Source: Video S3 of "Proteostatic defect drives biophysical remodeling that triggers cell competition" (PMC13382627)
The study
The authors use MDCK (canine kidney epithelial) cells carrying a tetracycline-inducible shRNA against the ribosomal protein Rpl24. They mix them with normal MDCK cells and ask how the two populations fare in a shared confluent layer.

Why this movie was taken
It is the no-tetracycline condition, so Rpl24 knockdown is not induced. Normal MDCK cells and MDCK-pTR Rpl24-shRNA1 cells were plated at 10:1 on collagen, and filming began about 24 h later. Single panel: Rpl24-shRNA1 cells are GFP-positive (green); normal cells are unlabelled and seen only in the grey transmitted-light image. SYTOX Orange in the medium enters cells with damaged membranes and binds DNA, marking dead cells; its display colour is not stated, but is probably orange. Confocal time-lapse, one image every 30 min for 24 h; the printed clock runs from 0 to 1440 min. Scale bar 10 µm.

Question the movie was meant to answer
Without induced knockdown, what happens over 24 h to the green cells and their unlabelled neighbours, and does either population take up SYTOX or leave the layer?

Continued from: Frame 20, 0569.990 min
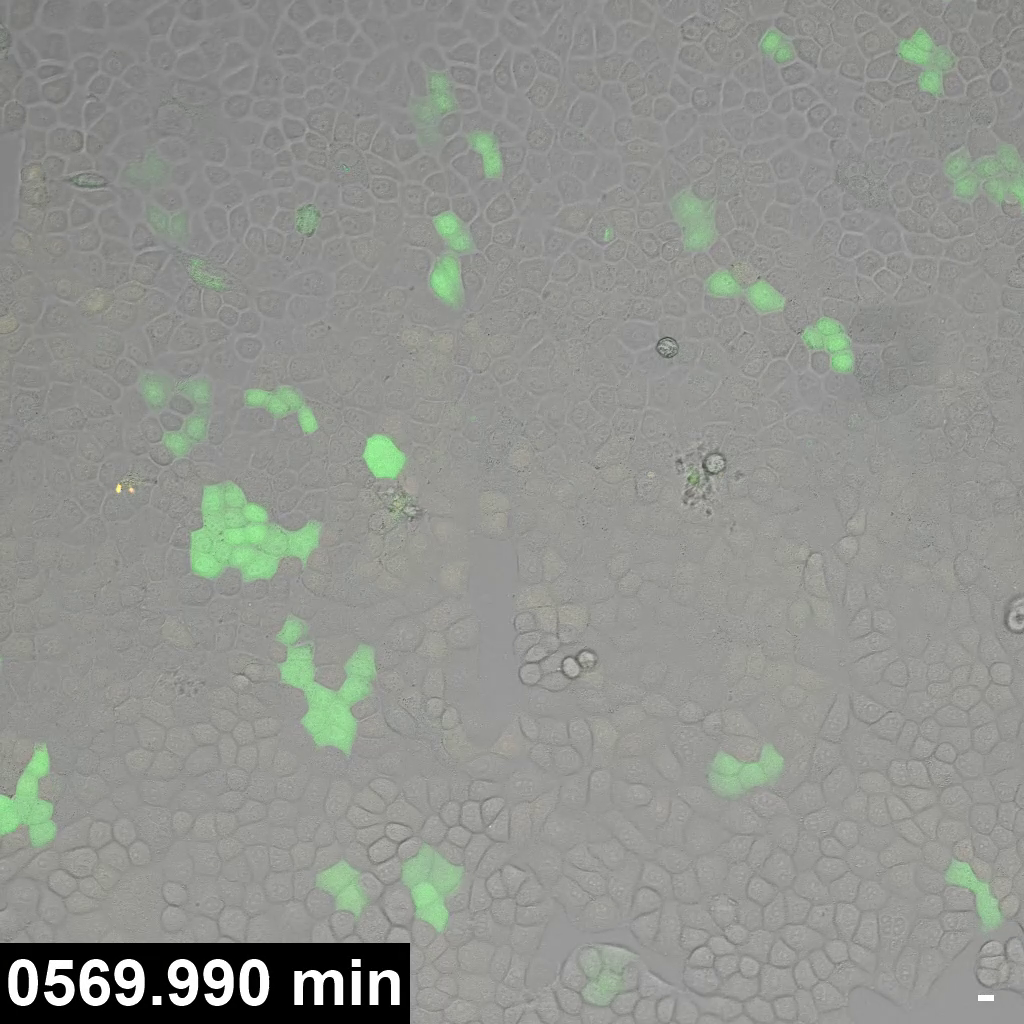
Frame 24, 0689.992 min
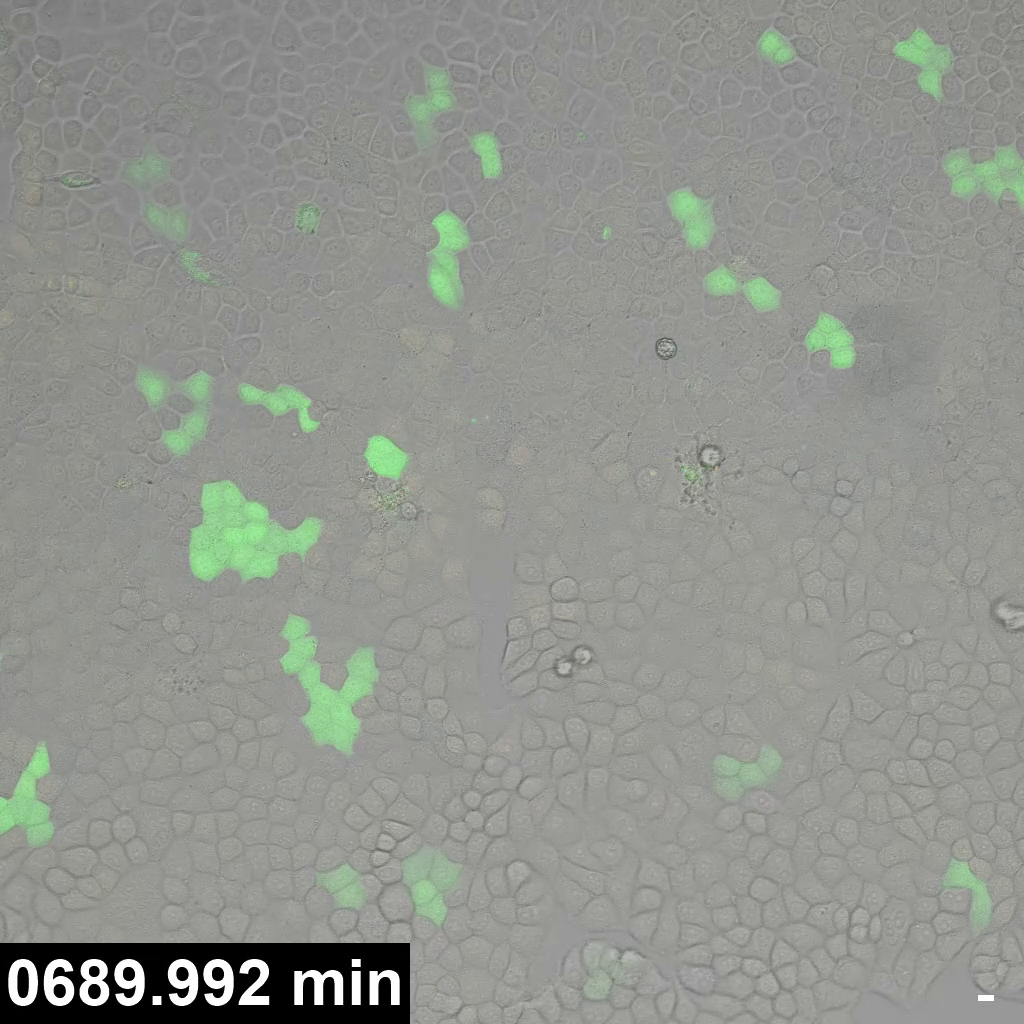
Both populations keep growing in a shared sheet, and the sheet is clearing its only SYTOX-positive debris. That material drops from two fragments to one by 600 min, weakens, and is gone at 690 min, leaving a small granular remnant. Neighbours may have engulfed or degraded it, but detachment or drift out of focus is equally possible. Beside the lone bright GFP-positive cell, the dead cell's remains spread as specks without a clear, lasting SYTOX signal, and the bright cell stays intact.

Below the largest GFP patch, a normal cell rounds up at 600 min and is two cells by 630 min, a clear division. Normal cells at the gap edge flatten and push into it, and the gap loses about a quarter of its area. The compact GFP clone by the smudge smooths out as its cells re-spread. By 690 min the end cell of the GFP chain next to the ring is bent into a crescent, and in the upper column-shaped clone a rounded, granular normal cell presses a hollow into the GFP-positive cell beside it. Rounding normal neighbours therefore seem to push the GFP-positive cells' borders inward without harming them. Upper patches brighten as lower ones dim, suggesting a focus shift rather than altered expression.

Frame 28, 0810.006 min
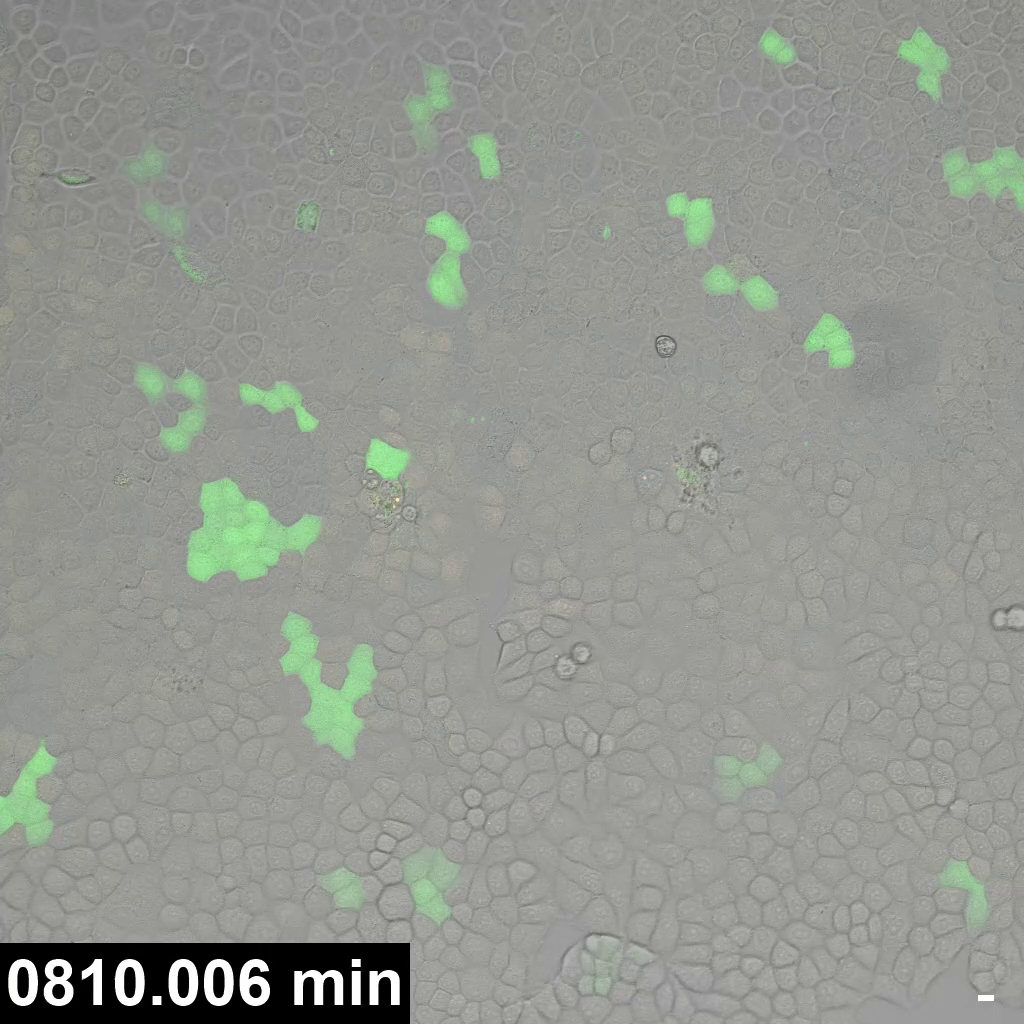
The dead cell's remains beside the lone bright GFP-positive cell now seem to be losing membrane integrity. Tiny SYTOX-like points, fairly clear by 780 to 810 min, appear among the granules, hours after fragmentation. Late dye entry fits secondary necrosis, when apoptotic remnants that have not been cleared begin to leak, though autofluorescent debris could contribute. The bright cell itself survives. At 780 min a normal cell rounds up against it and pushes in its border; by 810 min that cell has flattened into what look like two faint daughters, so this indentation is mechanical, not damage. MDCK cells are known to generate enough force when rounding for mitosis to push against confinement [PMC4696517].

Beside the upper column-shaped GFP clone, the granular normal cell that was pressing on it is replaced by two smaller cells at 720 min, again a division. The crescent-shaped end of the GFP chain recovers by about 750 min, so that deformation was also reversible. One GFP clone sprouts a compact, distinct lobe by 780 min, through division or rearrangement.

In the upper sheet a large, flat normal cell contracts into a coarsely granular round body at 720 min while its neighbours stretch toward it. At 750 min two round cells joined at a pinched point lie there, and both re-spread by 810 min, so a large cell has divided and none is lost. The central gap shrinks by about 40%.

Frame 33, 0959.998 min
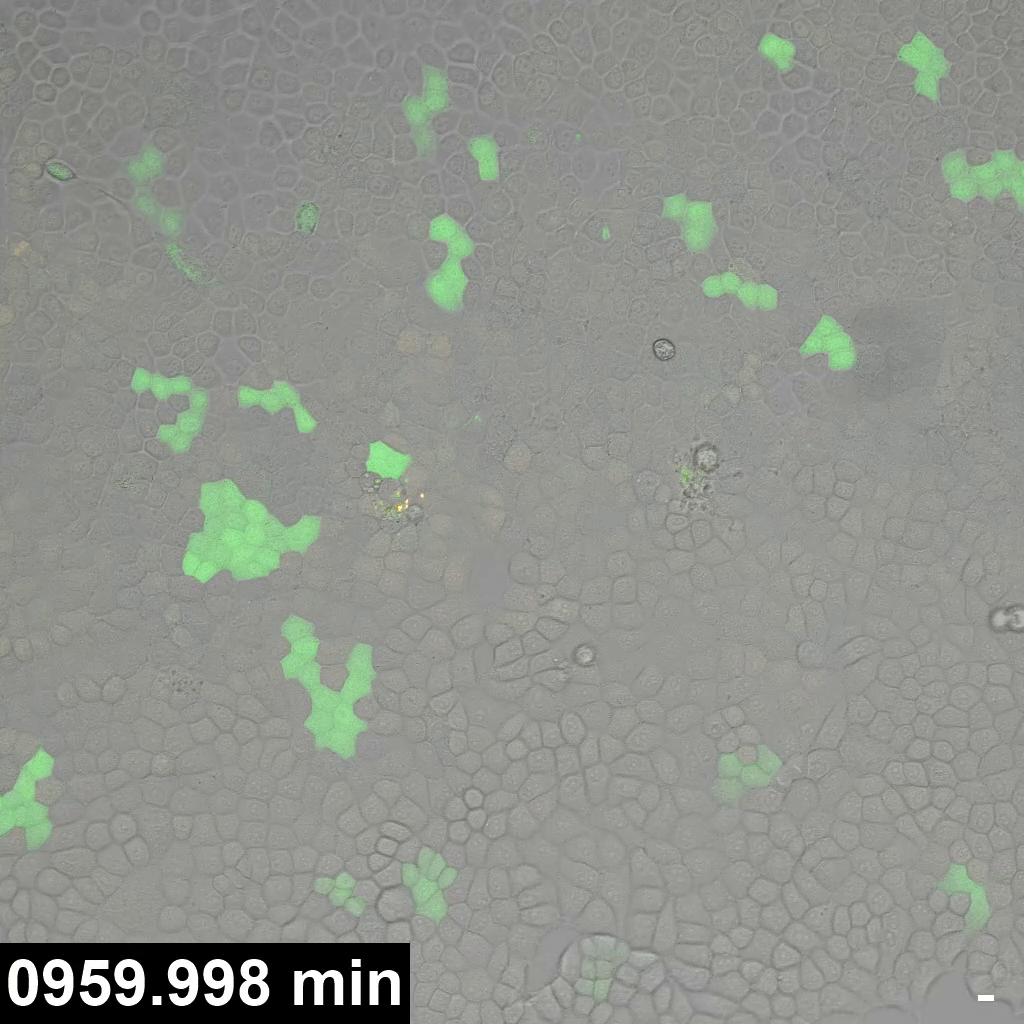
Division among the uninduced GFP-positive cells comes in a burst, so these cells still cycle strongly after 16 h beside normal neighbours. The two cells joined by a narrow contact become three lobes by 930 min and four by 960 min, indicating that both divided; that long-lived contact was therefore compatible with health. Two clones near the lower edge also split into several compact cells between 900 and 960 min, and the ring-like patch and largest patch add small lobes. Nearby divisions may reflect sister cells keeping similar cell-cycle timing.

Beside the lone bright GFP-positive cell, SYTOX signal strengthens by 870 min and then scatters. This supports leaking, disintegrating remnants better than autofluorescence, while the bright cell stays intact. One member of the persistent round pair collapses between 840 and 870 min, leaving a small, faint granular ghost in its place that is still there at 960 min. It probably died in place or tore away from part of itself, rather than simply floating off whole, and no SYTOX marks it. The earlier blebbed remnant persists without clear SYTOX.

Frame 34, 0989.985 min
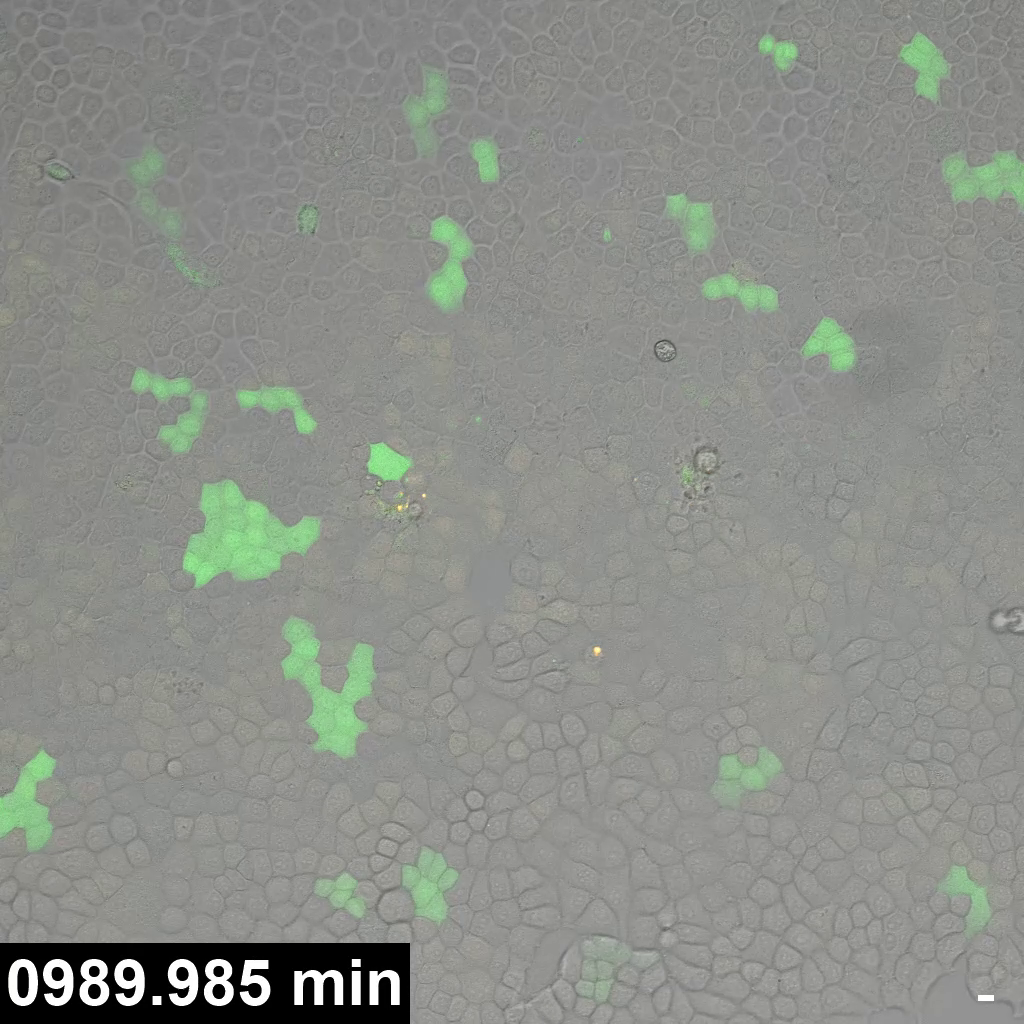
The uninduced GFP-positive cells are still dividing. The small, isolated clone near the upper edge of the sheet was a compact angular patch at 960 min and now has three lobes, one small and nearly separate. That fits a recent division with daughters not yet re-spread, although rearrangement could contribute. The clones that split during the last burst remain intact and are SYTOX-negative.

The clearest loss is among unlabelled cells. The last member of the persistent round pair was a bright, sharp-edged sphere at 960 min; at 990 min a flat, granular disc of similar size lies at nearly the same place, holding a compact SYTOX-positive body. This poorly attached cell has evidently died and lost its membrane integrity within 30 min, exposing condensed DNA to the dye. Here collapse and dye entry come together, unlike the slow leak from the earlier fragmented cell. Its long isolation suggests failed adhesion rather than competition, as no GFP-positive cell adjoins it.

The SYTOX-positive debris beside the lone bright GFP-positive cell dwindles slightly, and that cell stays intact.

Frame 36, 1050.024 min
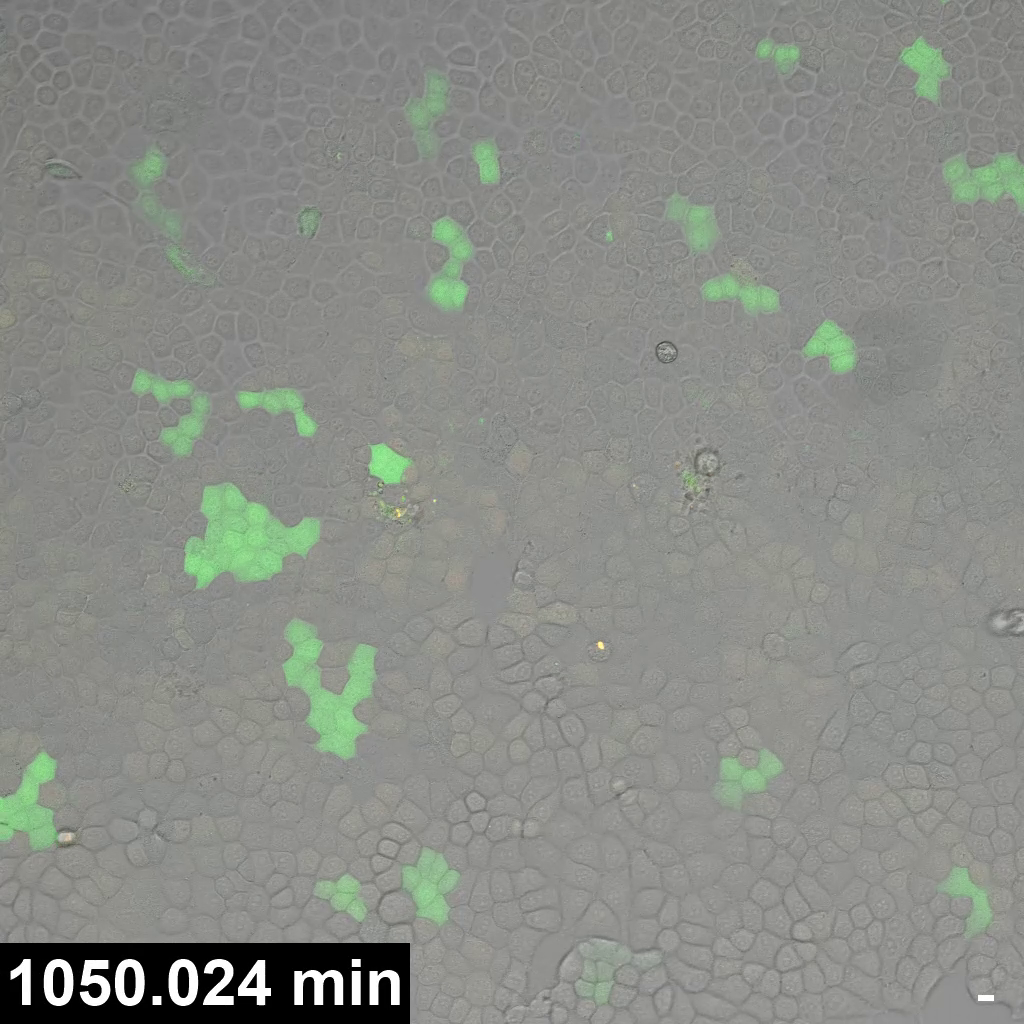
A normal cell touching the GFP-positive patch at the left edge dies while both populations keep dividing. That cell is flat and intact against the patch at 1020 min; at 1050 min a compact, refractile body with a faint SYTOX-like tint sits in its place and its neighbours have closed in around it. The speed and the bright, out-of-plane body suggest that the cell contracted and is being squeezed out apically as it dies, although upward movement itself cannot be seen. The adjoining GFP-positive cells stay intact.

A few cells away, a large, flat normal cell becomes rounded lobes meeting at a puckered point by 1050 min, with its neighbours drawn toward it. Neighbours can form such rosettes around a cell they expel, but no body or fragment is left at this one, so an attempted division of the large cell is more likely.

One end of an elongated GFP-positive clone rounds up by 1020 min and forms two compact lobes by 1050 min, as in mitosis. Below the largest patch, a round normal cell likewise becomes a pair, then begins flattening. The older SYTOX-positive remains persist.

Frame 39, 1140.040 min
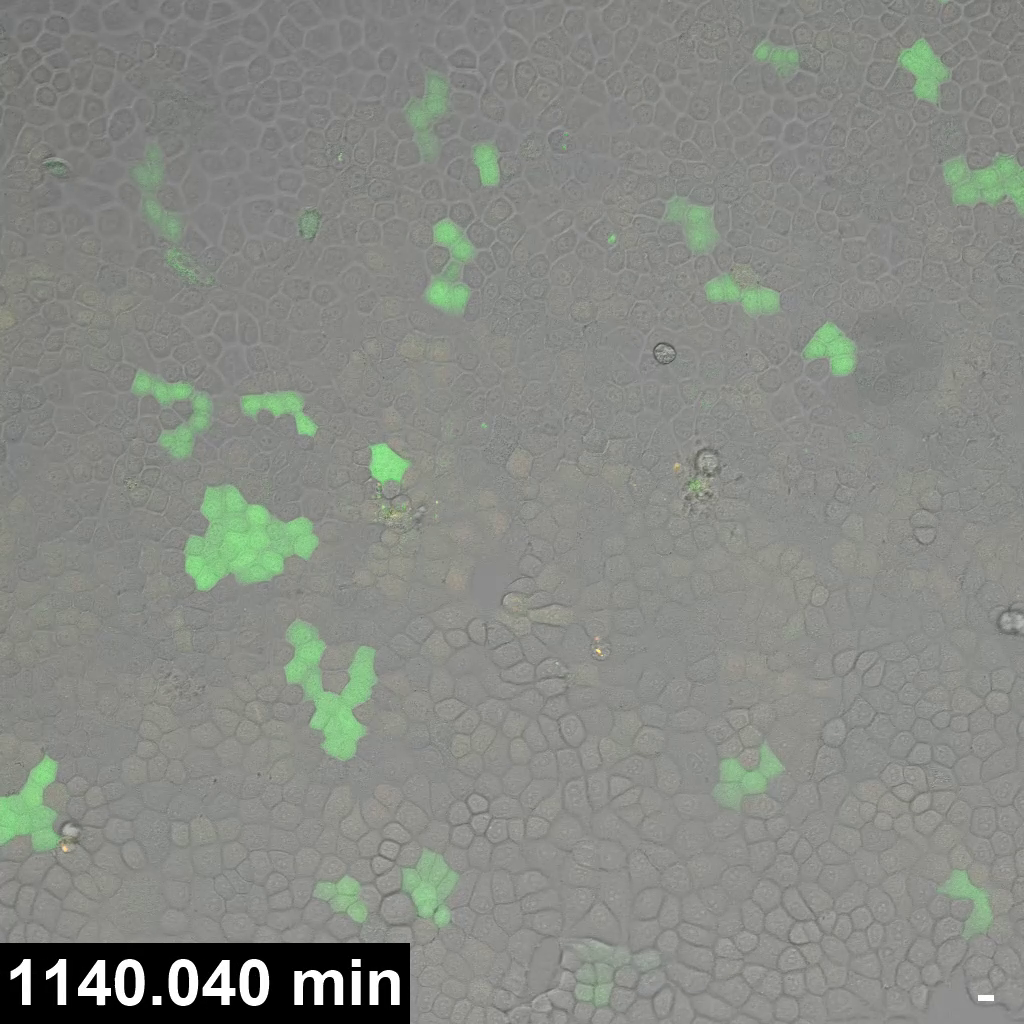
The body beside the left-edge GFP-positive patch is now clearly a dead cell. By 1080 min it has become a round refractile remnant with a distinct SYTOX-positive bead, and both persist, as expected when a dying cell breaks up and exposes its DNA. Dye enters this one within about 30 min of its collapse. The adjoining GFP-positive cells stay intact.

The puckered group nearby relaxes without losing a cell. Two rounded lobes touch at 1080 min, and by 1110 min a single broad outline fills the same area. Either the daughters have re-spread with no visible border between them, or cytokinesis failed and left one binucleate cell.

Uninduced GFP-positive cells keep dividing. The end cell of the largest patch rounds up by 1080 min and is two lobes by 1110 min, while another clone gains a small round lobe by 1140 min. Normal cells match them: one toward the far side of the sheet is rounded and elongated at 1110 min, then a pair at 1140 min, and others spread along the shrinking central gap.

The SYTOX-positive body near the gap splits into smaller pieces, and a tiny SYTOX-positive point now lies beside the long-lived blebbed remnant, possibly late leakage.

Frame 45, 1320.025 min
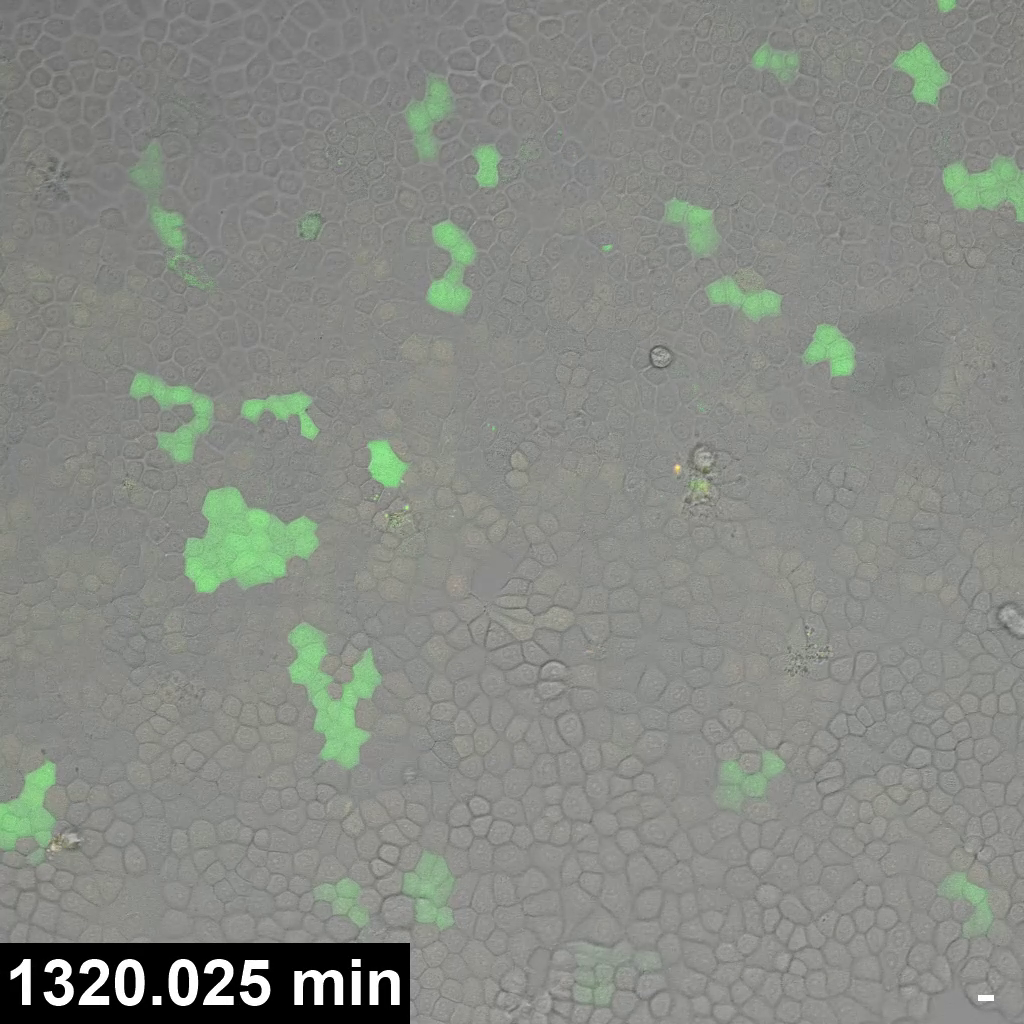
Loss continues as scattered single-cell deaths while the sheet renews itself around them. Among normal cells well away from any large GFP-positive clone, one cell is unremarkable at 1200 min and a scatter of dark fragments by 1230 min, an abrupt break-up that fits apoptosis; the fragments persist to 1320 min without clear SYTOX. The compact, faintly green body near the upper left edge, a refractile cell with a dim granular signal since early in the movie, also breaks into dark granules between 1260 and 1290 min. Its origin is uncertain. The SYTOX-positive debris near the gap fades after 1230 min and is gone, through engulfment, degradation or detachment.

The GFP-positive clones mostly settle: the largest loses its rounded lobes as its cells flatten, and none is visibly lost. The base of the V-shaped clone is an exception, dividing into distinct lobes with a cleft between its end cells by 1170 min. A normal cell rounds up between the arms of that clone at 1170 min, probably in mitosis, and compact cells remain there afterwards. Elsewhere a single normal cell is replaced by a close pair. At the small remaining gap, elongated normal cells now fan out from a pointed tip, suggesting traction or contraction at its edge.

